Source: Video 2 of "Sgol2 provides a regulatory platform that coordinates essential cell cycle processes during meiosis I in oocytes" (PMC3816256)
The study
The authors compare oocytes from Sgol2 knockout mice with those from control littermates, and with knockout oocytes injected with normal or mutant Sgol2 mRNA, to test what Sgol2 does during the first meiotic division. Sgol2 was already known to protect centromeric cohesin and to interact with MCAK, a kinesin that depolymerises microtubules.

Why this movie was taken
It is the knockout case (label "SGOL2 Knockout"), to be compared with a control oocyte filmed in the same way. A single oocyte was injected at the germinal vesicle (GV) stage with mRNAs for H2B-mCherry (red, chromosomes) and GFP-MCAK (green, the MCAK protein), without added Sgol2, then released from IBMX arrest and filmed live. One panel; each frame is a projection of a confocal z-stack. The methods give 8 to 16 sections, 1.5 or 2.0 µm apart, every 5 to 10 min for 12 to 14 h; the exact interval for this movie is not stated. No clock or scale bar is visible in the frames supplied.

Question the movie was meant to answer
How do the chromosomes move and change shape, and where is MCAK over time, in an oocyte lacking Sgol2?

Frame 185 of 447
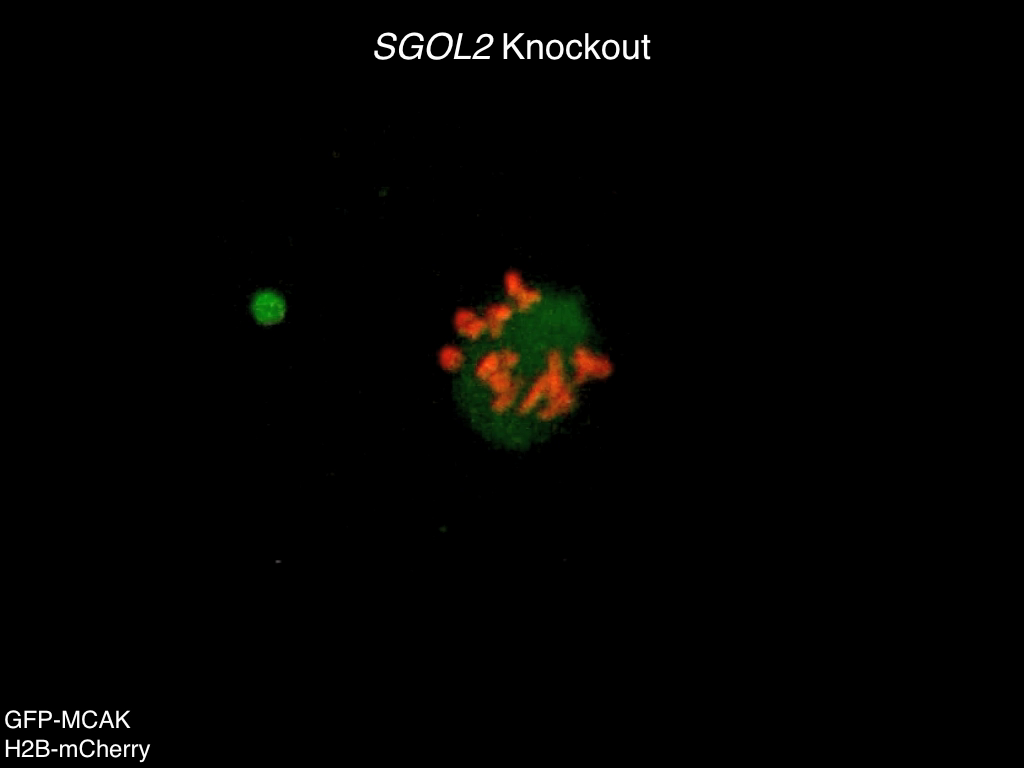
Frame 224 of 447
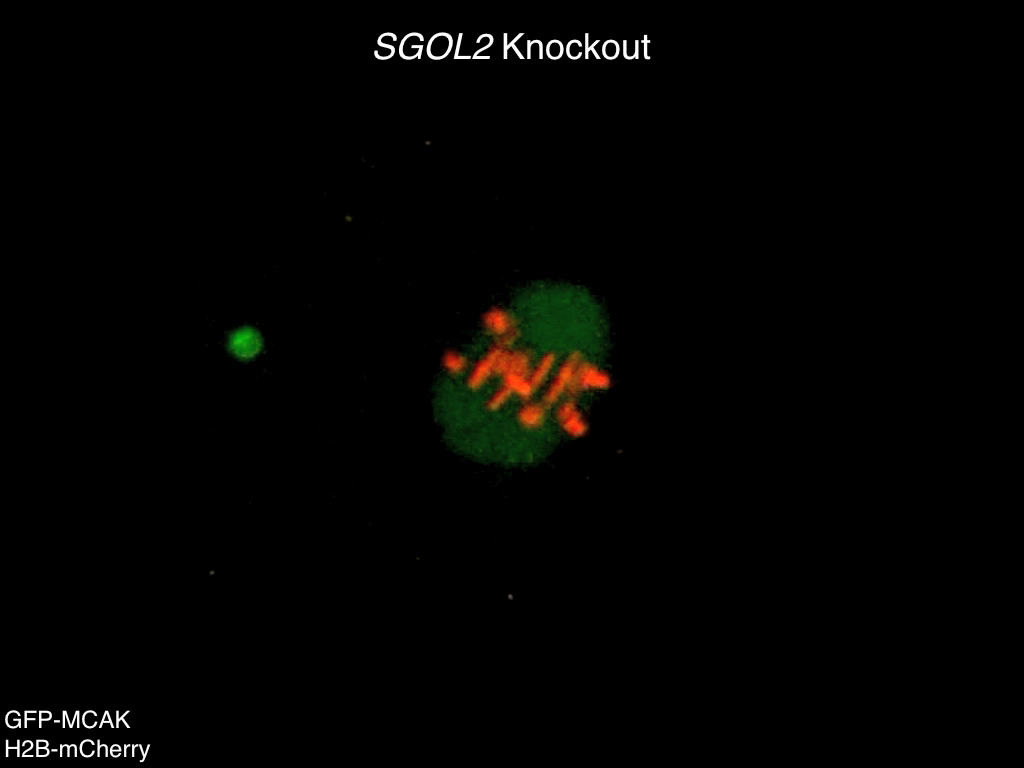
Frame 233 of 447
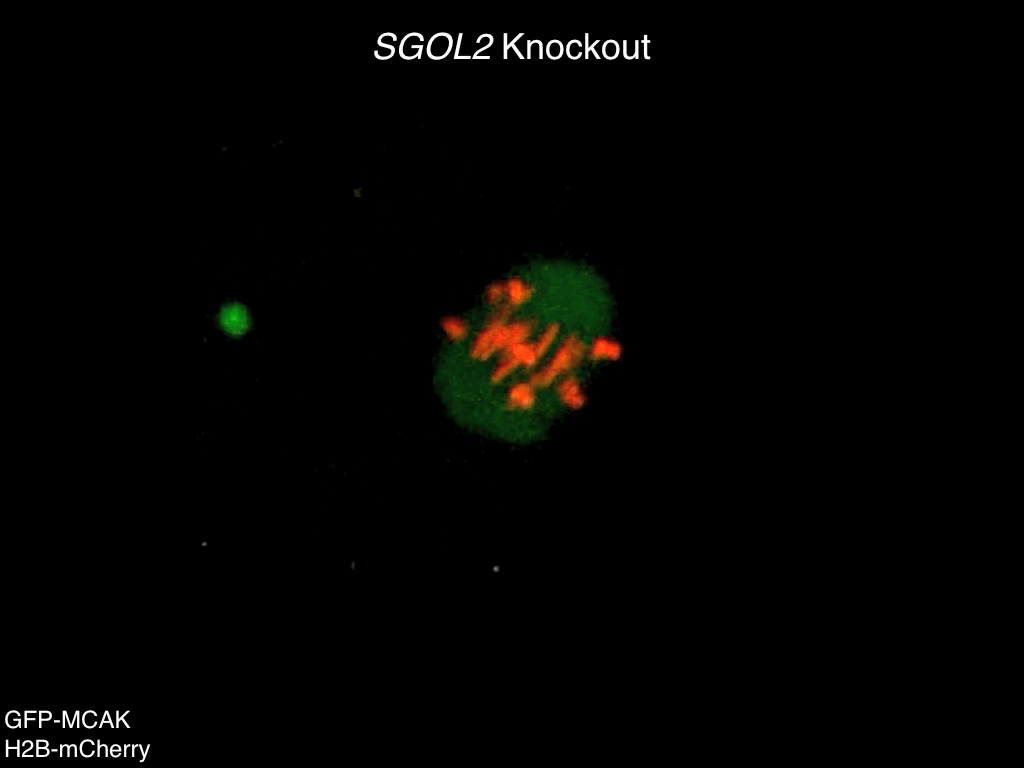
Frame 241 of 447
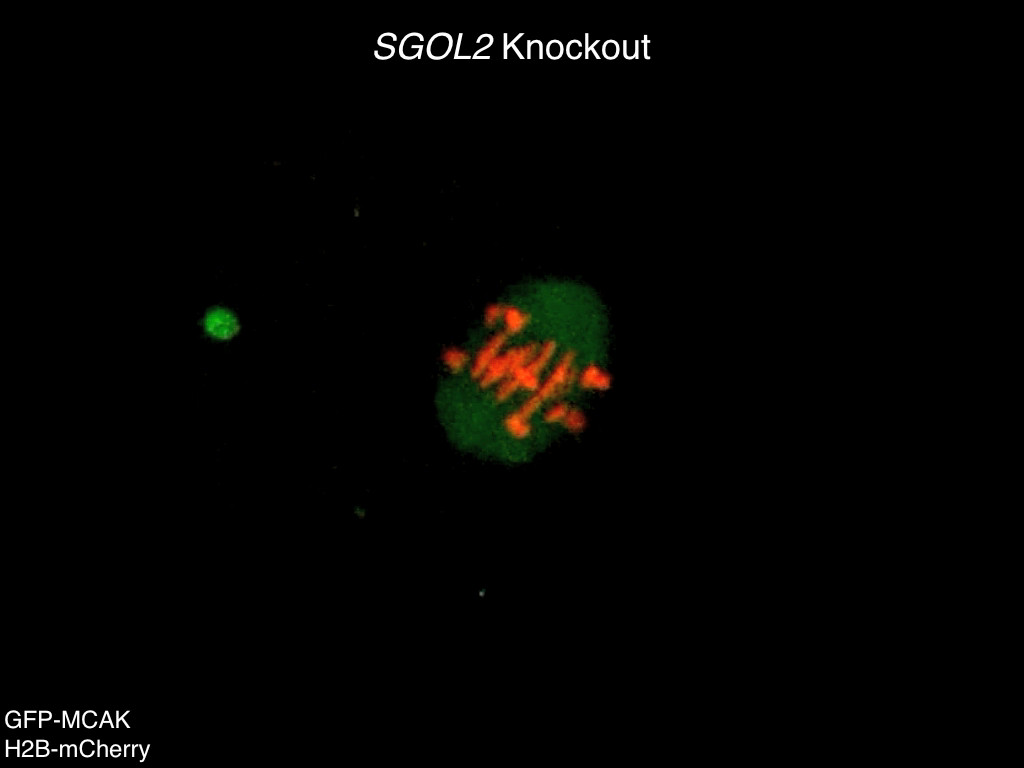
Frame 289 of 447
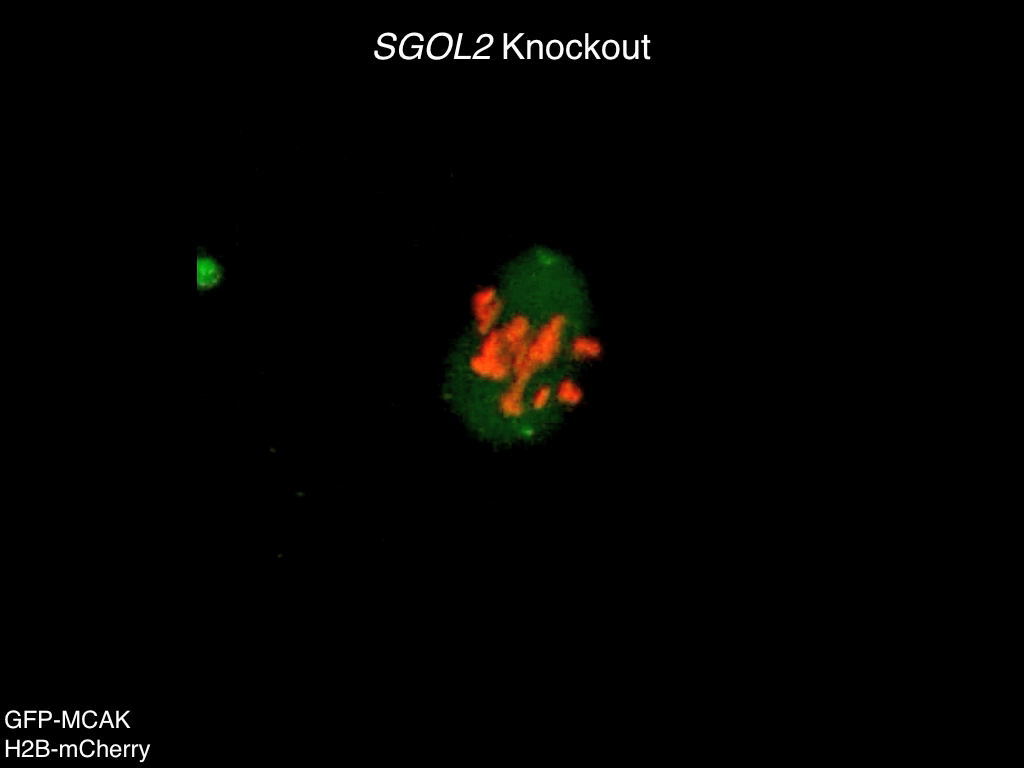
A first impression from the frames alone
GFP-MCAK fills the spindle and gathers at the poles but never forms centromeric dots, even on stretched bivalents. Seen: from 185 the bivalents become rods whose tips, where leading centromeres should lie, are exposed against a fairly even haze. No discrete GFP dots appear there through 416, while small foci appear at the poles from about 260-289. The protein is therefore made, able to concentrate locally, and present around the chromosomes. Earlier notes say a control carries dots at this stage. Inference: the loss is specific to the centromere, as expected if Sgol2 recruits MCAK there. A weak remaining pool hidden by the haze cannot be excluded.

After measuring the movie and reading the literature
Without Sgol2, MCAK makes no centromere dots
In one filmed mouse egg lacking Sgol2, the microtubule-shortening protein MCAK spreads over the spindle and collects near its poles but forms no clear dots on the chromosomes, which is exactly what the authors themselves report.

Untested first: the movie has no centromere marker, only one knockout oocyte was filmed with GFP-MCAK, raw single sections are not available, and a pool fainter than the spindle haze would often be missed.

Centromeres of meiotic chromosomes normally carry MCAK, a kinesin that shortens microtubules. The first reader saw that without Sgol2, GFP-MCAK fills the spindle and gathers at the poles but makes no dots at the tips of stretched bivalents.

The pixels agree. I counted compact green spots on chromosomes after removing green that follows red. None of 29 knockout timepoints (frames 185-416) had a spot of 30 or more, and 1 of 29 had one of 25 or more. In the control at the bipolar stage 15 of 15 passed 25 and 12 of 15 passed 30. Shrinking the control to the knockout's spindle size left 15 of 15. The knockout is not short of signal: its haze is 56 against 40, though display scaling between files is unknown. Bright foci do appear there from frame 260, in 16 timepoints, with 20 of 24 far out towards the spindle ends.

Some results limit this. The control shows only 1-5 strong dots at a time, and 0 of 12 early timepoints have any, like the knockout. At lower cuts the two movies overlap. Artificial dots were recovered 158 of 174 times at amplitude 60 but 68 of 174 at 40.

The other movies bear on cause. Dots are present at every timepoint measured with wild-type (22/22), N54A (16/16) and H150E (19/19) Sgol2, and at none with T521A T600A (0/14). Elongated control bivalents carry dots, but they are less stretched than knockout ones.

I conclude, at about 96%, that Sgol2 brings MCAK to centromeres while spindle and pole binding is independent. The movie shows the absence; the centromere and the mechanism come from the paper. Its spreads show endogenous MCAK lost from knockout centromeres, and CENPB-eGFP dots on stretched knockout bivalents show that centromeres can be seen there.

This is the source paper's own result. It says GFP-MCAK co-localises with MTOCs and microtubules but "never subsequently accumulates at kinetochores", and cites Video 2 in the same passage; Figure 6 displays it. The same dependency was known in Sgol2 knockout spermatocytes. The finding is real, correctly read, and nothing is left as new.

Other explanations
1. Haze or projection hides ordinary dots, about 2%. For: knockout haze is higher (56 v 40) and dots of amplitude 40 are found only 68 of 174 times. Against: dots at haze level are found 158 of 174 times, pole-side foci are found in 16 timepoints, and spreads free of haze also lack MCAK. 2. Too little GFP-MCAK, about 1%. Against: knockout spindle signal is at least that of control; display scaling between files is unknown, so this is not a strict match. 3. Stretching or abnormal attachment, not Sgol2 absence, removes MCAK, about 1%. Against: elongated control bivalents carry dots and CENPB-eGFP-MCAK sits on knockout centromeres; however knockout bivalents are stretched more than control, so this is not a matched test.

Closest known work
PMC3816256 (source; opened): same movie, observation and conclusion; nothing is left as new. PMC2652116 (opened): in Sgol2 knockout male mouse meiosis Shugoshin 2 is necessary for loading MCAK at the inner centromere; same dependency, but spermatocytes. It cites Huang et al. 2007 (J Cell Biol; not opened) for hSgo2 recruiting MCAK in human cells. PMC4513279 (abstract only): Aurora B-PLK1-MCAK in mitosis; no Sgol2 oocytes.

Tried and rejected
First detector run gave no output and was replaced (table printed, final save failed). The rescaling test failed once and was rerun. Cuts of 10-15 were rejected because they count rough texture in every movie, including T521A T600A. Even green on knockout chromosomes was not read as arm MCAK, because it follows the red display and cannot be told from bleed or display colour. Orange chromosomes after anaphase are outside the finding; haze rises there too (89 at frame 440).

